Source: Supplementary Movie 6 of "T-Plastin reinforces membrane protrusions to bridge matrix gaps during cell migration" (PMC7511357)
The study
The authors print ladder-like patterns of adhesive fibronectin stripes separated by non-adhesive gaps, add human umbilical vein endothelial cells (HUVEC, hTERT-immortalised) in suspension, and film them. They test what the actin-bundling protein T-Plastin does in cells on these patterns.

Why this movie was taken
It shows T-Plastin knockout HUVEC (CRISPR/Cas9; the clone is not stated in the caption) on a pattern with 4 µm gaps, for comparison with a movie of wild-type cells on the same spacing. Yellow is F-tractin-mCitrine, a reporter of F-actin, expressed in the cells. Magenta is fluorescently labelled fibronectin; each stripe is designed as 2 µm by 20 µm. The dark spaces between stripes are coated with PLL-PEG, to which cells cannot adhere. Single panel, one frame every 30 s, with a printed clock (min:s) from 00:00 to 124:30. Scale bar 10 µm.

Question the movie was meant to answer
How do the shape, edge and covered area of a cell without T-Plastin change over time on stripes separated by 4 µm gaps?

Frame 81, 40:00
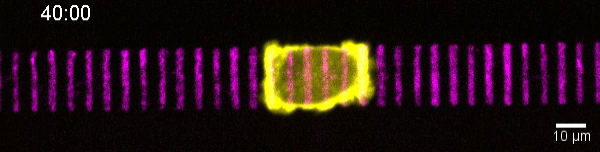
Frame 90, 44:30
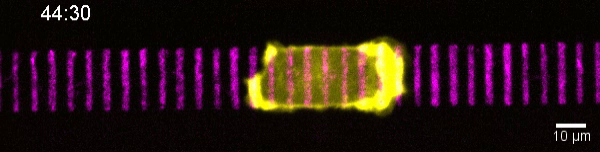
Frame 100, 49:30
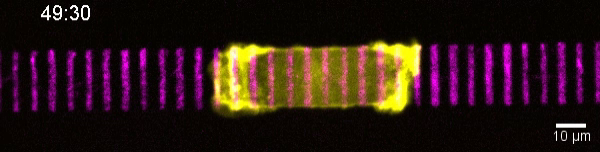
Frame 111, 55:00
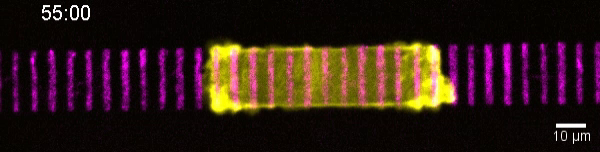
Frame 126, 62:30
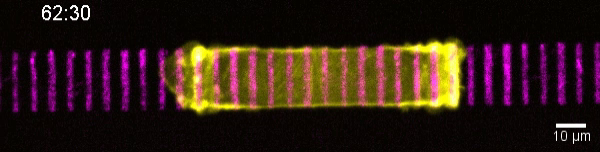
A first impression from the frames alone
The two ends take turns, and the cell midpoint stays pinned near the landing site during five-fold elongation. Seen: rough front positions read from the contact sheets put the midpoint between the ends within about 6-7 µm (about one stripe period) from 39:00 to 124:30, while length grows from about 34 to 175 µm. The midpoint swings toward one end by about 55:00, back by 62:30, across again by about 78:00, back by 96:00 and across by 113:30. This fits the stripe counts: one end gains two stripes while the other waits at 49:30-55:00, the roles reverse at 85:00-98:30, and reverse again at 98:30-110:00. Note 12 rejected strict competition because both ends can advance together, but loose negative feedback remains possible. Inference: membrane tension, a shared pool of actin or Rac activators, or a central mechanical anchor could make the end that is behind more likely to advance next. Regular independent stepping at equal mean rates is the main alternative.

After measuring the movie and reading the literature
A cell stretches evenly from a steady middle
In one cell that stretched from about 32 to 174 micrometres along a ladder of sticky stripes, the middle stayed within a 6.5-micrometre band, but whether the two ends influence each other is not established, because the apparent trading of speed depends on the analysis and was not clearly repeated in four other cells.

What could not be tested comes first: no movie here has a tension or Rac probe or a one-end block, and only one knockout and one wild-type F-tractin cell at 4 um can be followed while spreading. Cause and mechanism are therefore inference.

The geometry is as the first reader described. With both fronts tracked, this cell grows from 32 to 174 um between 39:00 and 124:30, the right end gaining 74 um and the left 67 um, while the midpoint stays in a 6.5 um band and swings about four times. Stripe drift is at most 0.33 um, so a moving stage is excluded.

The idea that the ends take turns is weaker. Stripe captures switch side 11 of 23 times, as chance predicts, and the lagging end is not significantly favoured next. A looser trading of speed is possible: after a cubic or higher trend is removed, whole-edge positions are anticorrelated at -0.6 to -0.7, and velocities dip at zero lag. Over the whole movie, however, a quadratic or exponential trend abolishes it, log and power trends leave -0.26 to -0.31 without significance, and the extreme tips show little. The stepped midpoint varies less than independent stepping predicts by SD (p 0.002-0.024) but not by range (0.054-0.17). Sign-flip tests give p about 0.01-0.03 over the whole movie and are not significant over shorter spans.

The full pattern is seen in 0 of 4 other tracked cells. The wild-type 4 um cell has a similarly steady middle over a matched length, 6.1 against 5.2 um, with no anticorrelation, so steadiness does not need trading. Wild-type at 8 um shows some anticorrelation but its middle wanders 15 um; the knockout at 8 um shows no anticorrelation; the Movie 5 cell travels along the ladder. Stills of another wild-type cell at 4 um grow unevenly by eye.

The best reading is ordinary: an unpolarised cell spreading at similar rates both ways in irregular bouts. Coupling through a shared limit is possible at about one in three. Nothing ties it to T-Plastin.

The source paper reports areas and stripe counts; no midpoint or coordination was found in the passages and Figs 1, 5, S1 and S4. Symmetric spread states and tension-coupled competition on lanes are known, as are out-of-phase lamellipodia. Only the elongation phase across gaps, in one cell, would be new.

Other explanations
1) Ends coupled by a shared limit (membrane area or tension, or a shared actin or Rac pool), so total length is smoother than the split: about 0.35. Seen in 1 of 5 tracked cells: around a cubic trend, midpoint SD 1.46 um vs half-length 0.72 um. Against: with a quadratic trend the order reverses (1.47 vs 1.84); no full repeat. The shared limit itself is untested. 
2) Central mechanical anchor: about 0.03; no restoring behaviour beyond null. Untested directly. 
3) Stage drift or segmentation artefact: about 0.02. Drift would give this sign, but stripes move at most 0.33 um; brightness or focus change would move both edges outward together. 
4) Effect of T-Plastin loss: cannot be tested with one KO and one WT F-tractin cell at 4 um; KO 8 um does not show it.

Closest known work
Nearest: PMC11062138 (opened, passages), review of cells on 1D lanes: two protrusions coupled by membrane tension, a spread state with symmetric protrusion, in-phase (Sens, Amiri) or antiphase (Ron) oscillations, and noisy oscillations with no fixed phase. Same: two ends on a line, symmetric spread state, possible competition. Differs: continuous lanes and steady or migrating states; what is left as new is only the description of the five-fold elongation phase across non-adhesive gaps in one cell. 
PMC5436877 (opened, passages): melanoma cells on fibronectin-coated post arrays, two lamellipodia oscillating out of phase, modelled by competition for shared Rac/Rho. Differs: one end retracts while the other grows; here both mainly pause or advance. 
PMC13279283 (opened, passages): local Rac protrusion raises membrane tension and activates Rho at the opposite side. Same: a possible mechanism; differs: optogenetic, neutrophil-like cells. 
PMC4900667 (abstract only): protrusion-raised tension inhibits actin assembly at long range in neutrophils.

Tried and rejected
Stage drift, duplicate frames and threshold dependence. Strict alternation: 11 of 23 switches. Mean reversion: not significant. Circular-shift p values of 0.000 were not relied on because there are few independent swings; phase-randomised and AR nulls with several baselines were used. WT 4 um tracking was noisy on the right edge, so it was redone with lower thresholds and then median-filtered, which lowered its midpoint range from 11-12 to 7.1 um and removed the apparent contrast with the KO. One script failed on a library argument. Movie 5 tracking is not drift-corrected.

